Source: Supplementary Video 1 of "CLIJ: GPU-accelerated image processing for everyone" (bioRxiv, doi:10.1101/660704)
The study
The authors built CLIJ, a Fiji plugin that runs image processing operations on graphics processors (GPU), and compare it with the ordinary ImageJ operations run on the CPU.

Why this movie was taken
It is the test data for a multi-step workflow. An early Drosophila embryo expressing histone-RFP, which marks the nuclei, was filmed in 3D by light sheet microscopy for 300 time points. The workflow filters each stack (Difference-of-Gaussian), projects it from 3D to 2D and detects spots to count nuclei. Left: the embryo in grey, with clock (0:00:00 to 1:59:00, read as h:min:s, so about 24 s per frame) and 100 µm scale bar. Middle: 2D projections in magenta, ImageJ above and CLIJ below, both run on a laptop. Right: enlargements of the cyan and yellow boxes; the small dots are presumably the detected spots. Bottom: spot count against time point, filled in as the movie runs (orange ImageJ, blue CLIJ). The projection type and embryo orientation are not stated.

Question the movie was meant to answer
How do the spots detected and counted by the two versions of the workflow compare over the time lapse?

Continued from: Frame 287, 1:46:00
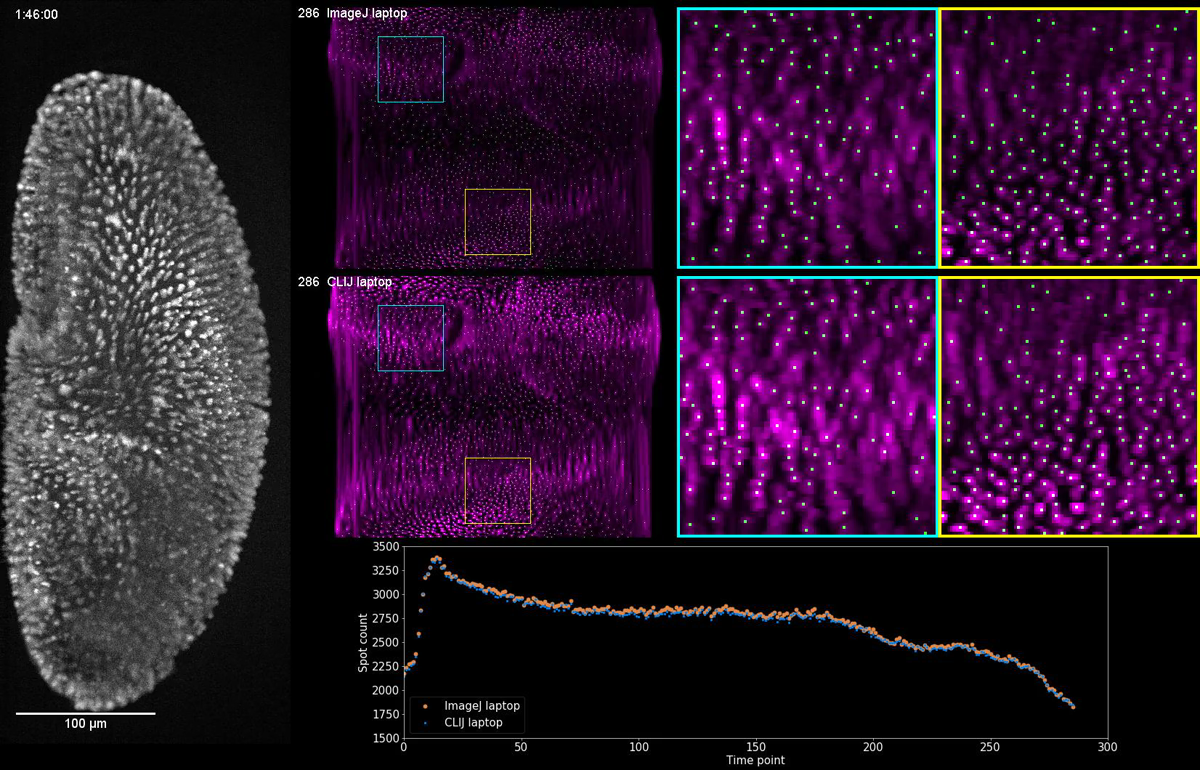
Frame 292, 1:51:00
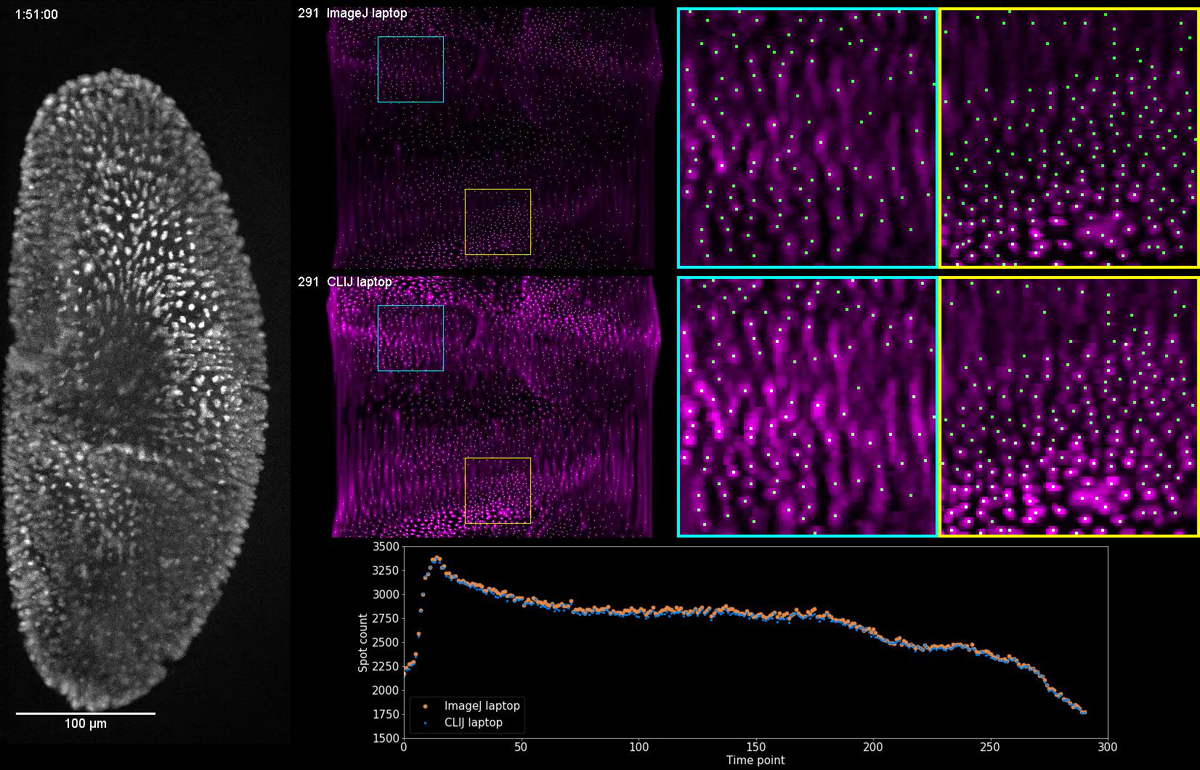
The embryo is still extending its germband, but the ventrolateral trunk nuclei are now changing state. From about 1:48 they become brighter, larger and more separate, and this intensifies through 1:51. I earlier called this area blotchy, but it has resolved into distinct nuclei, many changing from rods into compact, rounded bodies. This is expected as chromatin condenses and cells round up for the patterned cycle 14 mitoses, which in other work start prophase about ten minutes before anaphase at 21 °C (PMC11165716). No clear daughter plates appear yet; nuclei rising apically or better illumination could also contribute.

Between the cephalic furrow and this bright group, a lateral patch holds only sparse, dim nuclei. These may lie deeper, or belong to a thinning sheet such as the presumptive amnioserosa, which flattens at about this stage in other work.

The pocket moves headward at roughly 3–4 µm per minute, still slowing, and its opening narrows to a faint crescent. The cephalic furrow's bright row re-forms and curves, so the furrow persists.

Both counts ease together from about 1,820 to 1,770. In the enlarged view, some large bright nuclei fuse into one patch, supporting merging rather than loss.

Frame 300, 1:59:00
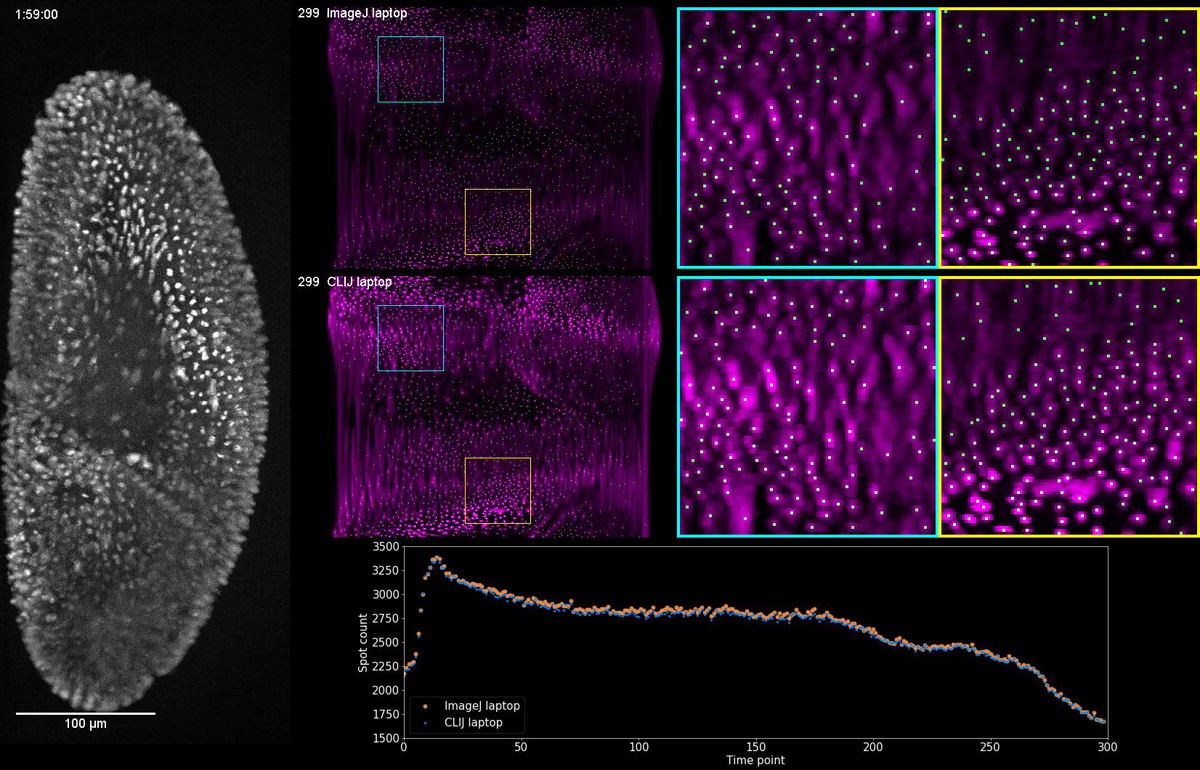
The embryo ends the movie still extending its germband, while trunk cells alongside a thinning lateral sheet begin to divide. In the bright lateral and ventrolateral band, condensed nuclei round up, and toward its posterior end a few flatten into bars and split into two short parallel plates about 5 µm apart, clearest at 1:54 and 1:59. These are metaphase and anaphase figures of cycle 14 mitoses. They come one at a time among neighbours still condensing, so division is scattered rather than a single wave. In other work, dorsal ectoderm bordering the amnioserosa is among the first to divide during extension, condensing for about ten minutes before anaphase (PMC11165716), so long-lasting brightness fits preparation for mitosis. Some nuclei also merge into irregular clumps.

The patch of sparse, dim nuclei behind the cephalic furrow becomes larger and more sharply bordered by 1:59, with a few faint, well-separated nuclei inside. This strengthens the idea of presumptive amnioserosa, whose columnar cells become flat and squamous in other work (PMC3817131). Nuclei sinking out of focus remain possible, as no membranes are labelled. The cephalic furrow's bright row breaks up late, leaving an oblique boundary with more crowded head nuclei.

Both counts fall together from about 1,770 to 1,670, so visible spots increasingly underestimate nuclear number as tissues fold and crowd.

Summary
This Drosophila embryo goes from a syncytium of shared cytoplasm to a folding epithelium, followed through chromatin-bound histone-RFP. A mitotic wave crosses it toward the pole-cell end in about two minutes, within the first 6, and daughter nuclei re-form and space out by 8. Nuclei facing us roughly double, from 13 to 28 per 1,000 µm², close to the 26.5 reported after the last syncytial mitosis (PMC5374399), so this is probably division 13. One long interphase follows, probably cycle 14. Surface nuclei elongate into radial rods by about 0:41, as expected during cellularization, though membranes are unlabelled. From about 1:08 the ventral midline loses order; by 1:18 a nearly nucleus-free strip marks mesoderm folding inside, and it fills by 1:25. The cephalic furrow appears around 1:22. Pole cells shift along the dorsal shoulder and into a posterior midgut pocket by 1:31–1:34, and this pocket then travels headward, slowing from about 7 to 3–4 µm per minute, as the germband extends. Known drivers, such as Twist, Snail and Fog acting through Rho and myosin, are not visible. By 1:59 a lateral region holds only sparse nuclei, and scattered cells in the bright band beside it are dividing.

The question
ImageJ and CLIJ report almost the same biology: both rise from about 2,200 to 3,380 spots with the division, plateau near 2,800, then fall to about 1,670 as tissues fold and crowd. ImageJ is often higher by roughly 1–2%, and the two nearly coincide late. The plots at 0:40:59, 1:18:15 and 1:59:00 show this, and the enlarged views place most spots on the same nuclei. The movie answers the comparison clearly for counts, but only partly for individual spots, as just two regions are enlarged. It does not show accuracy. Both mark empty pocket at 1:39:00, and both peak at little more than half of the roughly 6,000 nuclei expected after division 13 (PMC13197460), so many nuclei are merged or missed. Falling counts probably reflect hidden nuclei.

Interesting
First, the division wave travels one way at about 3 µm/s, leading along the ventral flank, while the pole cells lag. Cdk1 activity spreading through shared cytoplasm could explain it, as could mechanical signalling between nuclei (PMC3813724), with pole cells separate because they are already cellularized. I am confident of the wave, not its cause; a Cdk1 sensor filmed with histone-RFP, plus Chk1 perturbation, would test it.

Second, very bright nuclear clusters persist after division, then blur without leaving gaps. Diffuse patches remain in the posterior trunk through gastrulation, and one sharpens into a compact cluster by 1:24. They could be failed segregations dropped below the layer. My confidence is moderate, because depth cannot be measured here; tracking them in the original 3D stacks, and comparing Chk2 mutants, would test this.

Third, the sparse lateral region grows while nuclei beside it condense for about ten minutes and a few split into paired plates from 1:54. This could be flattening amnioserosa beside dorsal ectoderm entering cycle 14 mitosis. I am fairly confident of the divisions, less so of the tissue identities; a membrane marker, amnioserosa reporter and phospho-histone H3 staining would separate them.

